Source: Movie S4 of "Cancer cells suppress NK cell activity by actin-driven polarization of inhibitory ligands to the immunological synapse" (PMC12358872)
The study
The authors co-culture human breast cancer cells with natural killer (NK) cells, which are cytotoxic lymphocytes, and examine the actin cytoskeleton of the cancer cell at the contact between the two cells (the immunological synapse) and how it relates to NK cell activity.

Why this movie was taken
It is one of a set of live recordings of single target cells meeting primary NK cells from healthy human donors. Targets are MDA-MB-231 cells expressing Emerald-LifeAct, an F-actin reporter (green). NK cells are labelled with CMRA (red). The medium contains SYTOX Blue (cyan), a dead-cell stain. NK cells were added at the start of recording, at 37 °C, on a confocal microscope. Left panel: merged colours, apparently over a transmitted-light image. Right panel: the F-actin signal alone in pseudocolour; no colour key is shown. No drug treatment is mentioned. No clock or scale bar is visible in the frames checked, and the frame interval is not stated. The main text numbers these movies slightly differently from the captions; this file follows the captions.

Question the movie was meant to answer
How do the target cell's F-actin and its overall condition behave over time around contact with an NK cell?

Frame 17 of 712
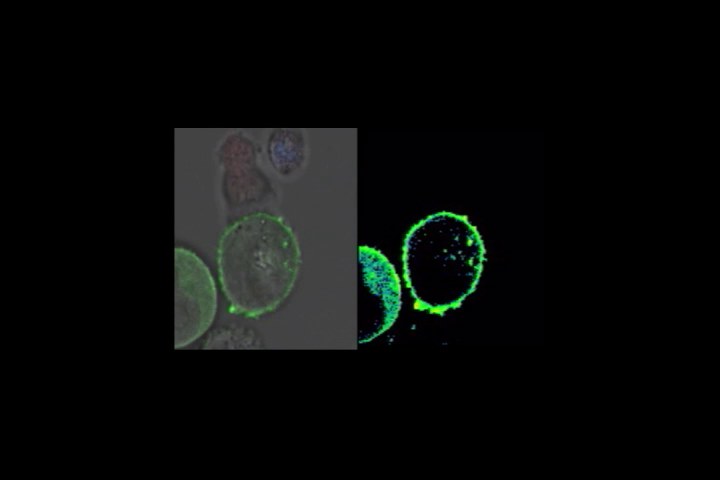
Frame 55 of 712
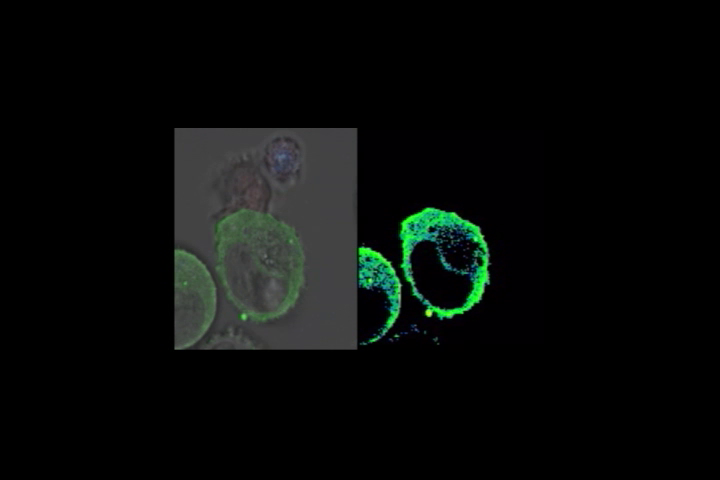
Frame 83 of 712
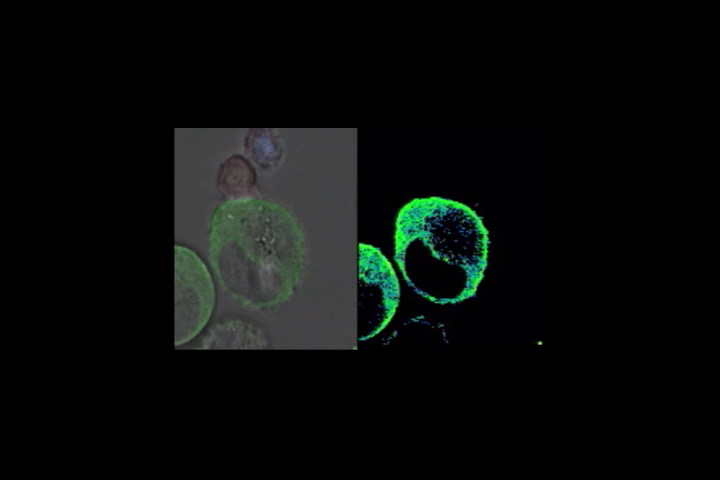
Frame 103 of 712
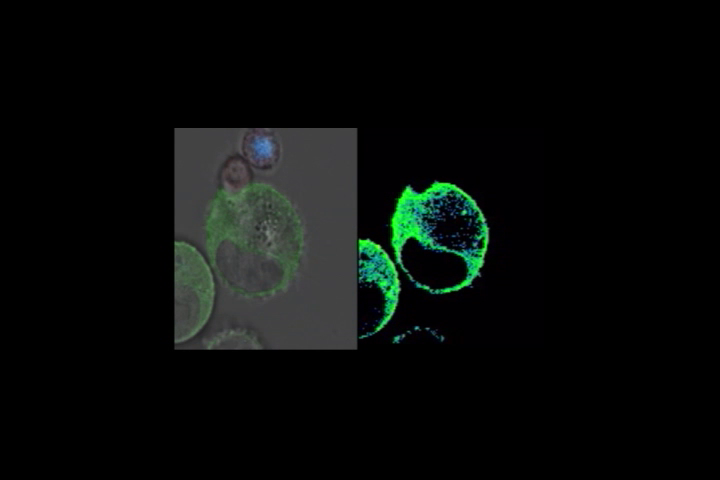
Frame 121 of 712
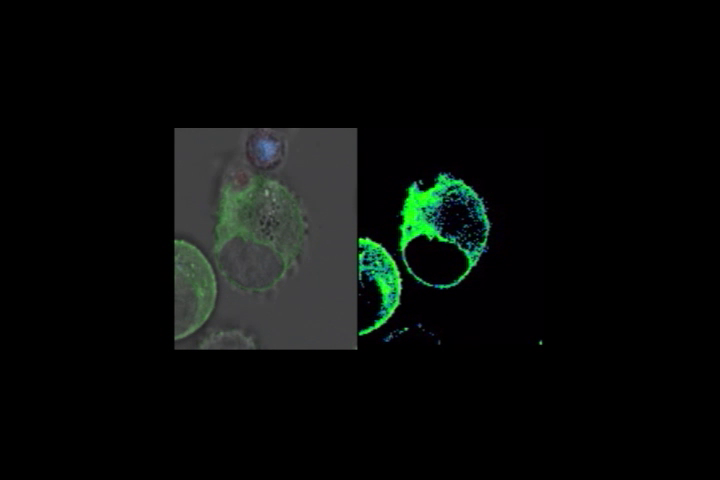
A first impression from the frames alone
Abrupt whole-cell actin state switch: a sharp cortical rim gives way to a cytoplasmic network with swelling and a faint perinuclear line. Up to frame 41 the target has a thin LifeAct rim and an almost empty interior. By frame 55 the NK side bulges, LifeAct fills the cytoplasm and a faint line follows the nuclear border, while the neighbour changes little. The reorganisation is cell-wide, not confined to the synapse. In other cells, a calcium rise can trigger a formin (INF2)-driven actin reset, with transient cortical loss and perinuclear assembly. A perforin-gated calcium pulse could cause the same thing here, making this the first readable sign of a hit, well before SYTOX. The NK cell tilting or rolling the target is the main competing explanation.

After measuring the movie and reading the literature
Dying target's actin rim gives way after contact
In this one dying cancer cell, the actin rim under a killer cell weakened abruptly and actin label spread into the nearby cytoplasm about ten minutes before the cell blistered; two other dying cells also lost their rims, but with much shorter or no lead time.

What drives the change cannot be tested here: these movies carry no calcium, perforin, membrane or z-stack readout. The one test I could run for specificity, an interior-to-rim ratio, did not separate this dying cell from survivors.

The change itself is real in the pixels. In Movie S4 the target starts with a crisp rim and little label inside. Each image is repeated about nine times, one per 66.5 s. The switch lies between two consecutive images, at frame 44/45, one to two minutes after labelled contact. In the first image the rim is halved only under the NK cell (39 to 20), while the opposite pole is steady (44 to 47). NK-side cytoplasm then rises from 6.5 to 18; the right-hand cytoplasm does not (7.2 to 5.9). So the event begins at the synapse and is regional, not cell-wide as first described. The synaptic rim recovers by the next image, but the interior stays filled and the other rim fades until blebbing at 15:31. The section grows about 12% after earlier drift. The neighbour is steady, which excludes gain and bleaching. Tilt is not excluded.

Cortical loss occurs in 3 of 3 dying targets. It is measured with NK-side-first order in 2 (S4, S5) and seen only by eye in S6, where my numbers did not confirm it. The ten-minute lead over blebbing holds in 1 of 3: about 2-4 min in S5 and none for the global collapse in S6. A clear nuclear line is seen in 1 of 3. Sampled frames of three survivor movies do not show the collapse. S4's neighbour has the same haze without dying in view, so haze alone means little.

The paper prints the event in Fig. S1D and calls this group 'little or no F-actin remodelling'. In the passages read, it does not describe an active loss.

The nearest opened paper is the calcium-mediated actin reset, where membrane perforation drives actin from cortex to perinuclear sites within a minute. That response reverses in minutes; this does not, and it is one-sided. A lasting INF2 response is known in neurons. Filament breakdown releasing the probe, or tilt, could also produce much of what is seen. I put NK-caused early damage at 65%, and the calcium/INF2 version at 20%. What is left as new is a similar-looking, synapse-first change in a few NK-attacked cells, not an established marker of killing.

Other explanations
1) Tilt, roll or focus shift, about 20% as main cause in S4. For: the target moved as the NK cell arrived; brightfield match was 0.43 at the switch against 0.75-0.78 in the next three steps; an obliquely cut cortex would look like one-sided haze, and the haze is one-sided. Against: match was similar (0.44-0.53) over the three preceding steps without an actin change; best angle only 6 degrees, though the scan is noisy; vesicles, nucleus side and a bright spot persist; neighbour unchanged. Out-of-plane motion is not excluded.
2) Simple filament breakdown releasing LifeAct, with no new network (about 40% as the molecular form, overlapping with the best explanation). For: diffuse texture, total not lost. Against: nuclear-border line.
3) Mechanical pressing or cortical detachment by the NK cell without a lytic hit, about 12%. For: one-sided and transient at the contact. Against: later death. Not testable here.
4) Display scaling, bleaching or splicing, under 3%: neighbour and background steady.
5) Ordinary variety of actin pattern: S4's neighbour shows the same cytoplasmic haze and dark nucleus from frame 1 and does not die in view, so the static pattern is not a death mark.

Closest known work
Nearest: PMC5140269 (opened, passages), calcium-mediated actin reset. Same: LifeAct leaves the cortex and gathers around ER/nucleus within about 60 s of ionomycin or membrane perforation, in MCF-7 and other cells. Differs: no NK cell; reversible in minutes; calcium and INF2 demonstrated. What is left as new: a similar-looking change in NK-attacked targets, starting on the NK side and followed by death.
PMC9558009 (opened): INF2-driven actin build-up in swelling neurons; persistent while stress lasts; different cell and trigger.
PMC6669444 (opened): a pore-forming toxin causes calcium-dependent actomyosin remodelling; cortical bundles form rather than the rim being lost.
PMC8181408 (opened): CLL targets without an actin response lyse with SYTOX and blebbing; collapse not described in passages read.
PMC10585106 (opened), PMC6563383 (opened): reviews of target-side actin; no such event in passages read.
PMC8323222 (abstract) and PMC12868199 (abstract): not opened.

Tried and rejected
Failed or contrary results:
- S4 right-side cytoplasm did not rise (7.2, 7.5, 5.9), so 'cell-wide' as first worded is rejected for the first steps.
- S6 sector peaks did not show NK-side loss (41.6, 45.7, 45.8), probably contaminated by bright neighbours and shape change; interior went 2.1, 5.2, 3.8, 1.4. A second mask gave NK-side 30.3 to 19.6, opposite 34.3 to 43.8, but inner label 17.9, 14.6, 17.6, 16.5, no sustained rise; that mask had a wedge error. S6 is therefore unmeasured. Its global collapse, first bleb and first blue rise (95th percentile 2 to 9) coincide in one acquisition, so no lead there.
- S5: a bleb is visible by frame 103, about two acquisitions after the global step (four by the paper's asterisk at 11:05), so the lead is about 2-4 min. NK-side rim fluctuated before (24.2, 12.9, 16.0). Total label fell 37k to 29k and a cell at the image edge dimmed 34 to 9 at the same step, so focus or drift may contribute.
- Interior/rim ratio across movies: S4 step 0.19 (0.37 to 0.56), but survivors reach 0.35 (S1) and 0.34 (S3); S5 gave no values; S2 was not measured. This test does not support specificity to dying cells.
- Simple threshold masks were unstable and discarded.
- Nuclear label changed little at the switch (1.8 to 0.8).

